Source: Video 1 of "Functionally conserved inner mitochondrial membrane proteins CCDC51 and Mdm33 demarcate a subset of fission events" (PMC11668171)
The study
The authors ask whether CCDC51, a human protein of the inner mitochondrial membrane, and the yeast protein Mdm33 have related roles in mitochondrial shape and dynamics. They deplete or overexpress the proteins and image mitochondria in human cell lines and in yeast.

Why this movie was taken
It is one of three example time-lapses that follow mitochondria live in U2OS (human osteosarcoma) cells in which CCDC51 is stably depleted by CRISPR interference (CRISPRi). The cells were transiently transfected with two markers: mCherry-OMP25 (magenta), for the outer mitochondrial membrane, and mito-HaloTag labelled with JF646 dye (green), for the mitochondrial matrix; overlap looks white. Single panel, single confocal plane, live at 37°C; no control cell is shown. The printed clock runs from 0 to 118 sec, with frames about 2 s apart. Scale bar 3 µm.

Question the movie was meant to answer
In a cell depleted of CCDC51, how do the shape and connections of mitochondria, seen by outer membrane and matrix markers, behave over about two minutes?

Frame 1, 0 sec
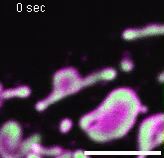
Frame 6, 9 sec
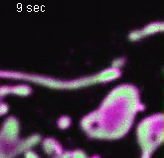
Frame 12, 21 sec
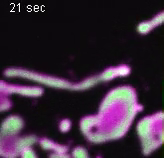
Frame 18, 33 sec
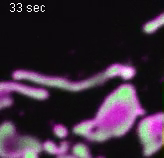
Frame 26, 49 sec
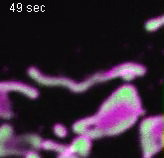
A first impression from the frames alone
A flattened mitochondrion with a small dark spot opens into a hook, as if a perforation grew and broke through its rim. Seen: the neighbour shows a small dim spot in its matrix-poor region early on, has a C-shaped matrix by about 63–90 sec, becomes ragged at 96 sec and is a U-shaped hook around empty cytoplasm by 104 sec. The large body has a similar spot dim in both markers, which closes and reappears but never opens. Inference: a fenestration could form in a thin double-membrane sheet, widen, and convert the sheet to a curved tubule when the rim gives way. This would be a route from sheet to tubule, distinct from being pulled out. The large body's gap would be the same structure held in an earlier state. Rotation of a bowl to an edge-on view is the main alternative, and part of the body is cropped.

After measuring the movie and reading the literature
The dark spot survives beside the new hook
In the one mitochondrion that turns into a hook, the gap comes in as a notch from the outside edge while a small closed dark spot is still there beside it, so the picture of a hole growing and breaking through its rim is not supported.

First, the limits. This is one event in one body, cropped at the right edge, in one confocal plane. The test that would settle it, volume imaging with a cytosolic marker, cannot be run. The identity of the spot across frames 49-51 could not be proved: frame 50 holds two equal dark dips, one inside the body and one at the crop edge, 4 and 5 px either side of where optical flow puts the earlier spot.

The first reader saw a flattened mitochondrion with a small dark spot become a hook, and proposed that a perforation widened and broke its rim. Both ends of that story are real. The link is not supported.

The spot is dim in outer-membrane and matrix markers from the first frame and in most frames is clearly the strongest dip in the body. It does not enlarge towards the event: deepest at frame 33, shallower in frames 35-49. The bright matrix rim is there from the start. Between 96 and 104 s the body becomes angular and then U-shaped.

The test is where a spot lies when the gap appears. In 4 of 4 frames from 98 to 104 s the notch enters from the upper outline while an enclosed spot lies 0.36-0.39 µm from the outside, walled off by brighter outer membrane (189 against 156 at frame 53; weak at 54). Detection without a seed still finds an enclosed dip in every frame 51-59, latterly at the crop edge. The hook's hollow is thus not the spot seen beside it. That one frame-50 dip burst and the other survived is not excluded; I give it 8%. The measure can see a gap close and return, as in the large body.

In Video 3, one lamella with a similar spot is cut by a cleft from its outline, away from the spot; the authors label it fission. Video 2 showed nothing comparable. Opening of a spot into a hook: 0 of 2 other movies.

My reading is a lamella indented, folded or tilted, with the spot a bystander. Cause and mechanism are untested, and so is whether the spot is a through-hole or a pit; ring-looking mitochondria in depolarised cells were mostly pits (PMC5762872).

The source already reports perimeter holes, fenestrae through both membranes, and rapid formation and dissolution of lamellae. Its stills of this movie stop at 89 s. What survives is ordinary for this phenotype.

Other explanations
(a) Rotation or tilt of a bowl or sheet, spot a separate feature: about 30%. For: abrupt change at frames 50-51, with a bright OMM band at upper right in frame 50, as for a fold or steep wall. Against: the bottom outline barely moves and a spot stays in focus in frames 50-53. One plane cannot decide.

(b) A perforation widens and breaks its rim (first reader): about 8%. For: two dips in frame 50, and the notch tip in frame 51 is only about 5 px from the frame-50 spot at (152,133); if that one opened, the edge dip would have to become the frame-51 spot, moving about 8 px left and 5 px down. Against: it must break an OMM ridge of 222, 16 px from the outside, within 2 s; flow gives the spot almost no movement toward the notch.

(c) Noise or compression: under 3%; seen in both channels over tens of frames.

(d) The spot is a blind pit or internal vesicle, not a through-hole: open, 40-50%, compatible with either story. OMM at the spot never falls to background, but blur of a small hole would do the same. Fig. 2D shows fenestrae in siRNA cells, Fig. 1G internal rings.

(e) An already open hook with overlapping arms: about 5%. OMM is continuous at the later notch position through frame 50.

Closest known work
PMC11668171 (opened): the source and the nearest. Same: perimeter holes, fenestrae through both membranes, lamellae forming and resolving. Differs: no hole opening into a hook described. Left as new: nothing firm, only that one hook formed from a notch beside a spot.

PMC5762872 (opened): ring-looking mitochondria after CCCP are mostly indented spheroids, 1% truly perforated. Same: a dark centre need not be a hole. Differs: depolarised cells.

PMC4680886 (opened): yeast lacking Mdm33 have hollow spheres enclosing cytoplasm; division confined to small tubular parts. Differs: yeast, no hole opening in the passages read.

PMC11749337 (opened): commentary on donut and spheroid mitochondria; no opening of a perforation in the passages read.

PMC6314542 (listing only): dynamic nanoholes in ER sheets, an analogue in another organelle.

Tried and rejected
Global dark-spot search jumped to gaps outside the body; replaced by a seeded tracker, which strays in 32-33 and loses the spot in 55-57 and 59. An unseeded per-frame dip list recovers an enclosed dip in 51-59. Steady growth tested and rejected. Optical flow meant to prove spot identity across frames 49-51 did not: predictions miss by 3-5 px and frame 50 has two candidates. 'Large body never opens': its gap fades by about frame 40 and returns at 55 near the same lobe root; whether it is the same gap is unknown. Searches found no published hole-to-hook conversion; word matching in open papers only, so weak evidence of absence. Not possible here: volume imaging, a cytosolic marker, control cells.

